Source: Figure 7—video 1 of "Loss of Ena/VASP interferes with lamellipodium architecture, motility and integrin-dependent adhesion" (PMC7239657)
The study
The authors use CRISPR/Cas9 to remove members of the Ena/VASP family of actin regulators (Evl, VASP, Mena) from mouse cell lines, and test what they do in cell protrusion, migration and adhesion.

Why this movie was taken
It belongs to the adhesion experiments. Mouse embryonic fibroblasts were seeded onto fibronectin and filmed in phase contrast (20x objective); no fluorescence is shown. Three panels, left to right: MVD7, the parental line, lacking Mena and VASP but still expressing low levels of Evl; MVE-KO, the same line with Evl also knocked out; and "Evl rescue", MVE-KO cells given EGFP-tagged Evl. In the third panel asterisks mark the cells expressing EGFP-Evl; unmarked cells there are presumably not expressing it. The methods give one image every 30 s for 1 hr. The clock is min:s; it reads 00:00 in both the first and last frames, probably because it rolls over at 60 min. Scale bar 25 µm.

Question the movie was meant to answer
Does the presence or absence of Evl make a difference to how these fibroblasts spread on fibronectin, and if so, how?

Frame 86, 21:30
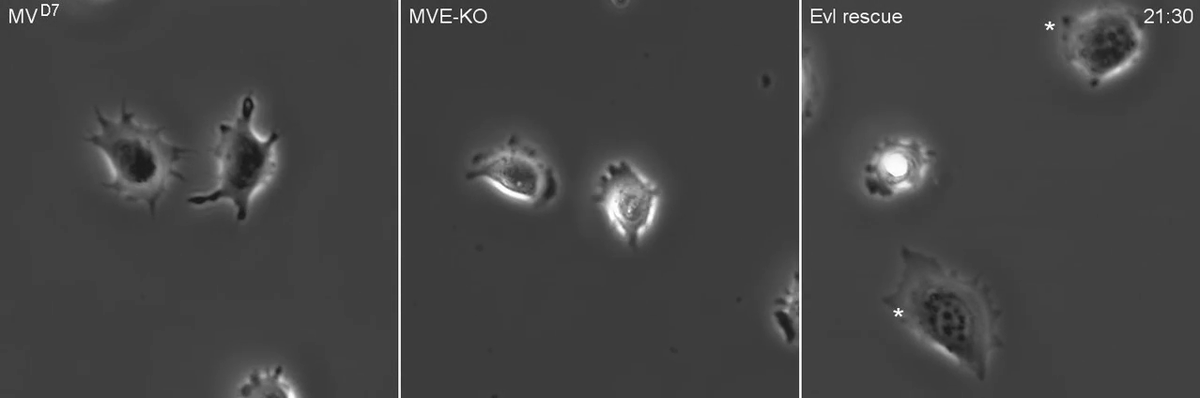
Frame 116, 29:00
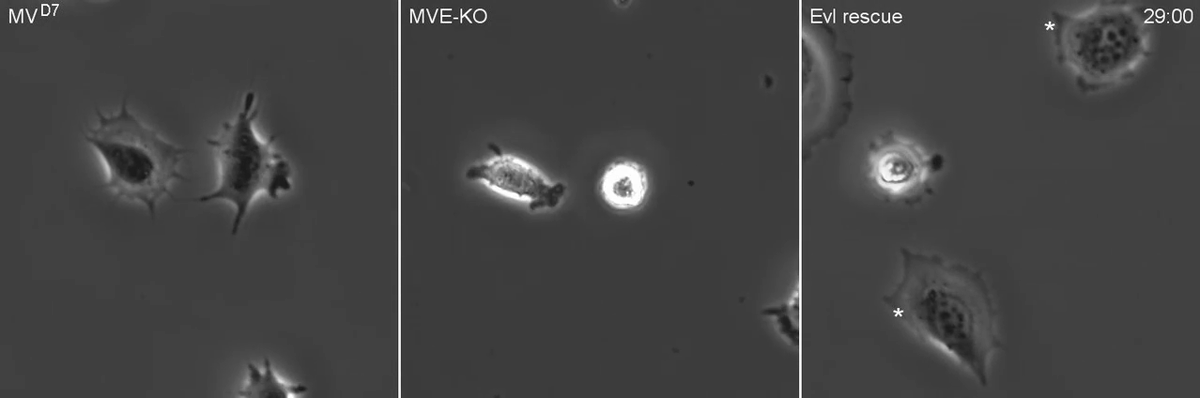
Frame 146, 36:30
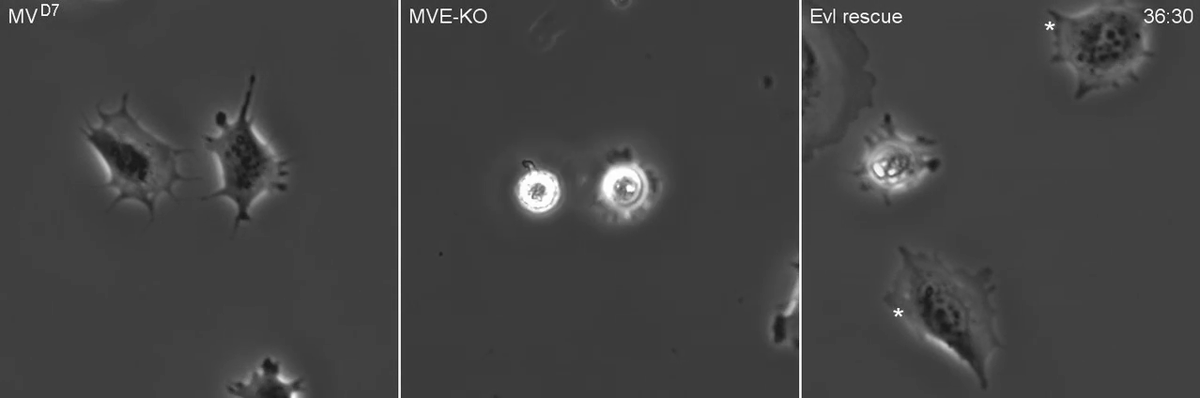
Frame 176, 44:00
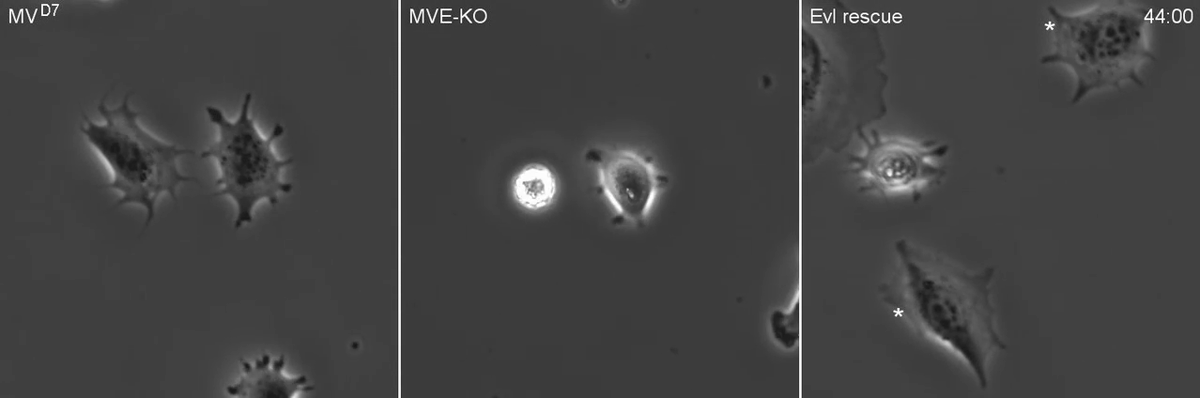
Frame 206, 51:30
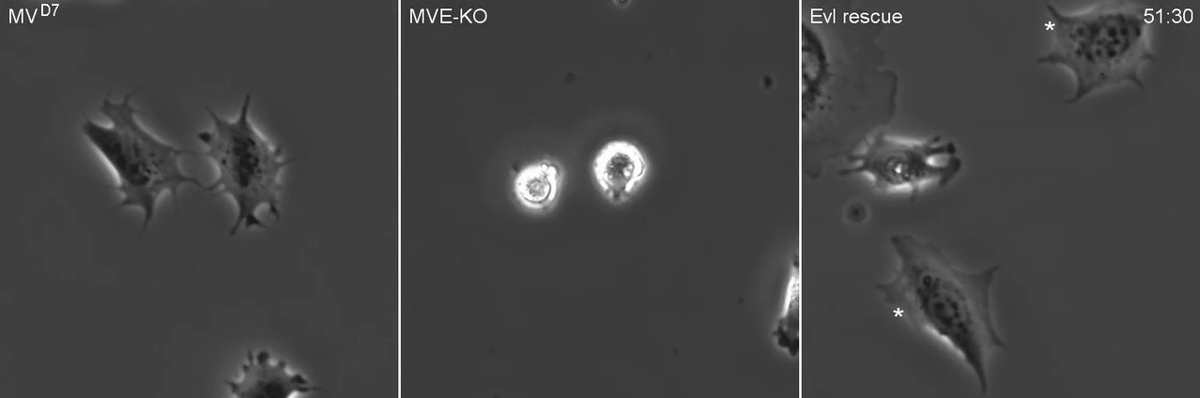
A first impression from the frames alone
Knockout cells collapse toward their ruffling side, so failed adhesion moves them in steps. Seen: three collapses share a geometry. One MVE-KO cell loses its lower foothold and rounds up toward its upper dark ruffles at 22:00-24:00. It does so again at 46:30-49:00, toward the dark clump at its upper left. Its neighbour becomes a half-moon, then bipolar, then recoils about 10 µm at 29:00-30:00 toward the end that keeps a ruffling clump. The twice-collapsing cell ends several micrometres from its start, displaced the same general way each time. Inference: these may be exaggerated rear retractions of cells that had polarized, in which release spreads to the whole cell rather than stopping at the rear. That would be a crude slingshot-like motility, and it differs from simple isotropic loss of grip. Contact between collapse direction and later front is only suggestive with three events.

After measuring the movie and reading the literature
Weakly attached cells peel off one side first
Two mouse cells lacking all three Ena/VASP proteins spread and then rounded up again, and in all three collapses one side let go while the other stayed in place; whether the side that holds is the ruffling side, and whether this moves cells in steps, cannot be decided from so few events.

What cannot be settled comes first. The movie shows no adhesions and no myosin, and only three collapses in two cells, so cause, genotype dependence and stepwise motility are untested.

A fibroblast landing on fibronectin should flatten and stay flat. Here two of three knockout cells (MVE-KO: no Mena, VASP or Evl) spread and rounded up again, one of them twice. The third is cut by the panel edge and did not visibly round up. The first reader proposed that each collapse runs toward the ruffling side, as a crude slingshot-like motility.

One-sided collapse is real in three of three events. The right cell moved 9.2 µm up-left at 20-27 min and 7.3 µm in almost the same direction at 45.5-50 min; the left cell recoiled 12.2 µm to the right near 30 min. The far edge came in by 12-24 µm while the near edge held, and a scan of all margin angles agrees. Retraction fibres mark the losing side. Drift and flow are excluded. Release is therefore not simultaneous around the margin.

The ruffle link is undecided. With a narrow rim, dark protrusions lay on the collapse side before one of three events; with a wider rim, two of three. The right cell's ruffling side also flipped within minutes before each collapse. Persistence is mixed. The two jumps make up most of the right cell's 16.5 µm net movement, but both cells gave back about 4 µm. After its first collapse, protrusions started off to the left and then settled near the collapse direction; after the second, they began on the opposite side.

The simplest account is peeling: a cell on few weak footholds loses one, and its tension pulls it to the other. The paper supplies the weakness, in smaller, vinculin-poorer adhesions and lower traction energy. Overshooting retraction of a polarized cell remains a live rival. No MVD7 or EGFP-Evl cell rounded up (0 of 5), but neither did the one unmarked cell in the rescue panel, and the numbers are too small for a genotype claim.

The paper reports slower spreading, not collapse, in the passages read; its Figure 7A shows another knockout field with five cells and no visible collapse. Collapse of detached lamellipodia is published for talin-null fibroblasts, and an unstable rear for FAK-depleted ones. What remains new is small: the one-sidedness and size of the recoil in Ena/VASP-null cells. Counting collapses in the original knockout movies would be the next step.

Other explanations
1. Polarized rear retraction that overshoots, giving slingshot motility in steps (about 25%). For: the right cell went the same way in 2 of 2 collapses (118, 119 deg) with most of its net movement in them; ruffles are on the collapse side in 2 of 3 events with a wide rim, and in 1 of 2 right-cell collapses protrusions later settled near the collapse direction. Against: 1 of 3 with a narrow rim; ruffles at both ends of the left cell; ruffle side flips within minutes; first protrusions after right collapse 2 point the opposite way; both cells give back about 4 µm.
2. Isotropic loss of grip, shift only from an off-centre footprint (about 3%). Against: the all-angle scan, 3 of 3 events.
3. Stage drift, medium flow or tracking artefact (about 2%). For: floating debris crosses the field. Against: checks.
4. Mitotic rounding or an unhealthy cell (about 5%). For: a tubular bleb on the rounded left cell, frames 180-214. Against: both cells start to re-spread within the hour, no division is seen, and one cell rounds twice in about 25 min.

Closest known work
Nearest opened: PMC4749545: talin-null fibroblasts given Mn2+ on fibronectin form circumferential lamellipodia that 'eventually detached from the substrate leading to the collapse of the protruded membrane'. Same: spreading that fails for lack of anchorage. Differs: isotropic spreading, different gene, no direction or displacement. What is left as new is only the one-sidedness and 7-12 µm displacement in Ena/VASP-null fibroblasts.
PMC7463699 (opened): FAK-depleted Rat2 fibroblasts spreading on fibronectin form no stable rear and become bipolar with two protruding ends. Same: two-ended state. Differs: they elongate and do not round up.
Abstract only, not opened: PMC2684528, Nudel knockdown and edge shrinkage from poor adhesion of protrusions; PMC3086868, keratocytes at low adhesion small and round with variable protrusion and retraction; PMC10881163, fibroblasts move by irregular, abrupt trailing-edge retractions.
PMC7239657 (source, opened): less spreading, adhesion and traction; no collapses found in the passages read.

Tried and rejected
A first segmentation lost the right cell and was redone with overlays. A second speck could not be tracked. A first angular ruffle map was confounded by the phase halo and the left cell's tubular bleb. My earlier conclusion from fixed-rim counts, that ruffles fail to predict direction in 2 of 3 events and that no setting reversed this, did not survive a wider rim and time series: the left cell reverses and the right cell flips with time, so the result is undecided. My earlier statement that new protrusions never followed the collapse direction is also narrowed: after right collapse 1 they settle near it within about 2 min of reappearing. Control cells used a more sensitive mask and a shorter smoothing. The area drop of right collapse 2 is muted (minimum 4-min ratio for that cell 0.74, similar to the 0.73 of a flat EGFP-Evl cell), because the halo inflates rounded cells; area alone therefore does not separate collapse from narrowing, and rounding is judged by eye.

